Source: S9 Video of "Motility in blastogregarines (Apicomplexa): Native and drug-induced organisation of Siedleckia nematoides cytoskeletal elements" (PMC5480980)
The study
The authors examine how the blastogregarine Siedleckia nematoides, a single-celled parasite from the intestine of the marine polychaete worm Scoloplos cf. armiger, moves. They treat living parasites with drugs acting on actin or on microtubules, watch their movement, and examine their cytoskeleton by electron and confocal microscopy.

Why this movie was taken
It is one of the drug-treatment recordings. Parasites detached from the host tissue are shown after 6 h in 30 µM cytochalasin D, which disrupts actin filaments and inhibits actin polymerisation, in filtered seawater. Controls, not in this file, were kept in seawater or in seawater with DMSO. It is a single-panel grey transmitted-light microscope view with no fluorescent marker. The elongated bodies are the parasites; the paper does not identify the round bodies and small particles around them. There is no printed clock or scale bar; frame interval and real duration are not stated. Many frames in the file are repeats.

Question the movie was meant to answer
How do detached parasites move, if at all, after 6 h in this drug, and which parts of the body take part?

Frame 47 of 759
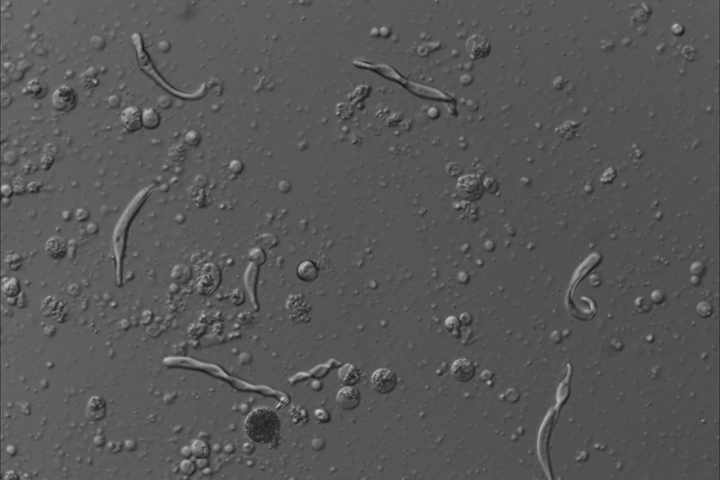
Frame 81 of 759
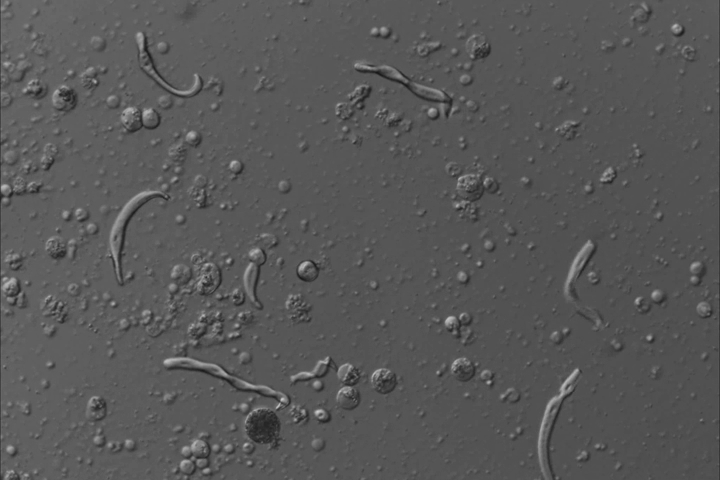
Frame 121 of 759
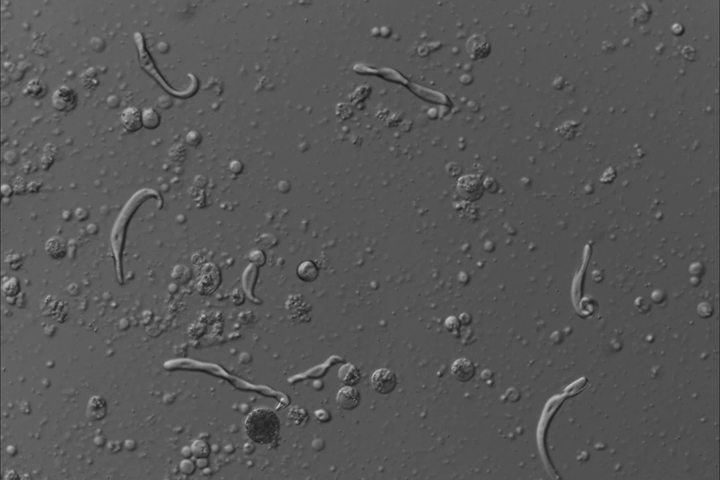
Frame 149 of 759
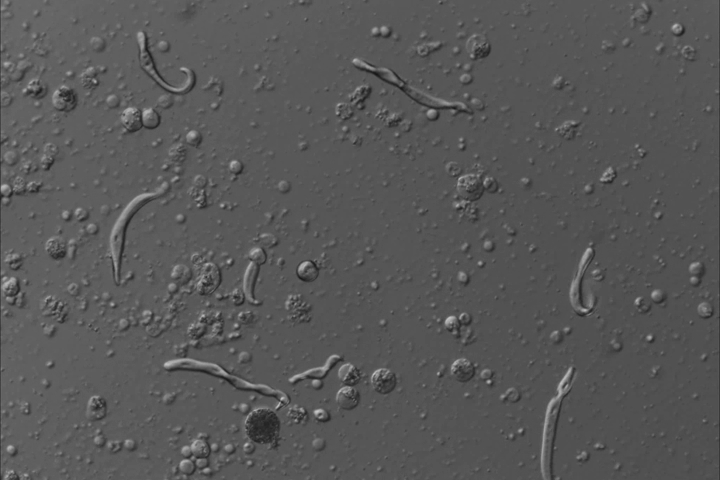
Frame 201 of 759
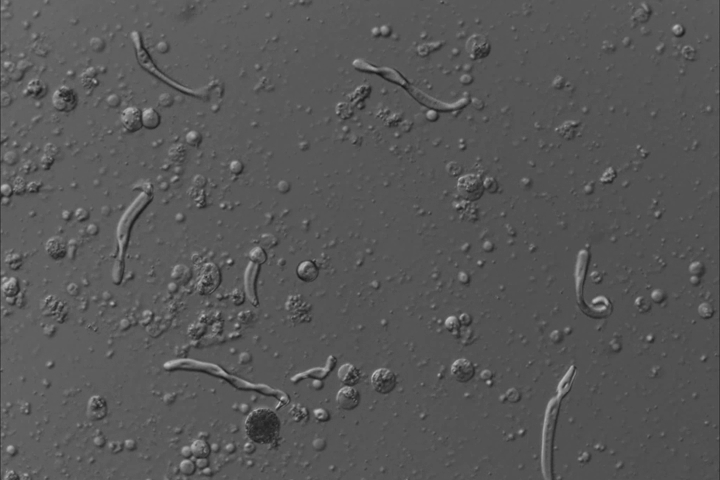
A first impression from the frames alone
The bend cycle alternates between two forms, so its real period may be two strokes. Frames: about 20 frames after each opening, the coil takes one of two forms in strict turn. Form one is a more open hook with a thick, bright tip and a broad, blunt far half (44-65, 195-235, 365-389, 541-562, 713-735). Form two is a tighter closed loop or spiral with a narrower far half at first (109-130, 275-303, 454-479, 627-670). That is nine coils with no exception that I can see. The notes treated the coils as one repeated stroke and found roll timing inconsistent (notes 8, 11, 13, 14, 15); alternation could explain much of that. Inference: the flattened body may roll about half a turn per cycle, so bends toward the same side in the image would use opposite faces of the cell. The cell would then alternate sides in its own frame, as the upper-left and left-hand cells visibly do. I know of no description of a two-stroke cycle in a blastogregarine, but I cannot search the literature here.

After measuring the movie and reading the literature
One-sided coiling parasite alternates two coil shapes
One drug-treated worm parasite that seems to repeat the same coil toward one side in fact alternated between two coil shapes in all nine coils filmed, so its full cycle is two strokes; whether its body turns over between strokes is untested.

What was not tested comes first. The proposed half-turn of the body needs a surface mark or depth information, and this flat recording has neither. No control cell showed the same pattern. The finding rests on one cell and nine coils.

Siedleckia nematoides is a flattened, twisting single-celled parasite. After six hours in an actin drug, one detached cell coils the same end toward the same side of the picture again and again. The source paper sums up bending at this dose as 'prevailing to one side'.

The coils are not all alike. There are about 134 distinct images and eight fast openings 84-96 frames apart. At matched times 9 of 9 coils alternate by eye between a hook with its bright tip over the body and a closed ring. With images rotated into register, the closest match of every coil, 9 of 9 at three phases, is a coil of the same form. Resemblance is higher two strokes apart than one (0.803 against 0.696 at +45 frames), and odd/even is the best of 126 splits. A whole-movie recurrence curve peaks slightly higher at 168 than at 84 frames. Single traits are poorer: far-half width overlaps at all seven phases, and tip brightness and opening blur do not separate cleanly.

The cause is open. For a two-sided beat with rolling: two of two neighbours followed bend to opposite sides in turn, the left-hand one at 152-162 frames, close to two strokes here; and at 4 of 8 openings the tip first curves the opposite way. Against it: the other 4 openings show no clear counter-bend, and the far half shows no clean half-turn. Rocking, with the tip alternately above and below the body, is nearly as likely.

Other movies do not support it directly. The seawater cell has a regular beat without a two-beat excess, and the short-treatment cell is irregular, both by a coarser measure. In seawater the ribbon turns freely and the image side of coils follows no strict order by eye. The drug's role is therefore unknown.

The passages read, Table 3 and Fig 1 do not describe this alternation; Figs 2-8 were not opened. The nearest papers opened are the source itself, the mouse sperm study with alternating rolls, and Selenidium coiling and rolling. What remains new is one well-ordered sequence in one cell, and a caution: one side in an image need not be one side of the cell.

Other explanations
1. Same bending face each stroke, with the tip passing above the body in one stroke and below in the next (rocking, no roll). Untested, needs depth. For: tip lies in front in hooks; counter-bend missing at 4 of 8 openings; no clean half-turn in width. Against: counter-bend at 4 of 8; 2 of 2 neighbours alternate sides. About 38%.
2. Chance, drift or heading-dependent DIC shading. For: nine coils in one cell; heading turns; coil 8 intermediate in brightness; scalar traits overlap. Against: a steady drift cannot alternate; nearest match has same parity in 9 of 9. About 5%.
3. Contact with glass or beads shapes the coil. Untested. It could help a roll but does not alone explain two forms. About 7%.
4. Repeated or spliced frames. Excluded: repeats are 4-6 frame holds; strokes differ in heading and position.

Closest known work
Nearest, opened in passages: PMC5480980 (source): same species and drug; side-to-side bending, twisting, 'prevailing to one side'. Left as new: strict alternation of two coil forms in one cell that looks one-sided.
PMC6023239 (opened in passages): mouse sperm roll one way, then the other, in turn, linked to out-of-plane movement. Similar idea, measured there in depth; different cell and motor; roll not measured here.
PMC5669490 (opened in passages): Selenidium with coiling and uncoiling, helical twisting, rapid rolling. No stroke sequence.
PMC4354980 and PMC8387022 (abstracts only): sperm rolling with an asymmetric beat. Different organisms.

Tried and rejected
Far-half width: overlaps at 7 of 7 phases; mask versions touched nearby beads. Bright-tip area: coil 8 overlaps; peak brightness rank 13-23 of 126. Blur at openings: 793, 621, 712, 666 after hooks, 1099, 1086, 687, 836 after rings; rank 6 of 70, not significant. Stroke timing: no clean odd/even pattern. S2: similarity 0.621 at 48 frames, 0.610 at 96, so no two-beat excess; S8: peaks only at 192 and 300. Those used a different measure from the main movie, so they are weak nulls. S2 coil side by eye, rough because folded coils are hard to call: about half of successive scorable coils changed side, so strict alternation in the image was not seen there. The tip signals in the two neighbours crossed zero 7-9 times, which is about right for the left cell but more than a clean 314-frame cycle predicts for the upper-left one. Other cells: component analysis gave no consistent shared period, and their sides were not scored. Internal mark as a roll marker: not decidable.

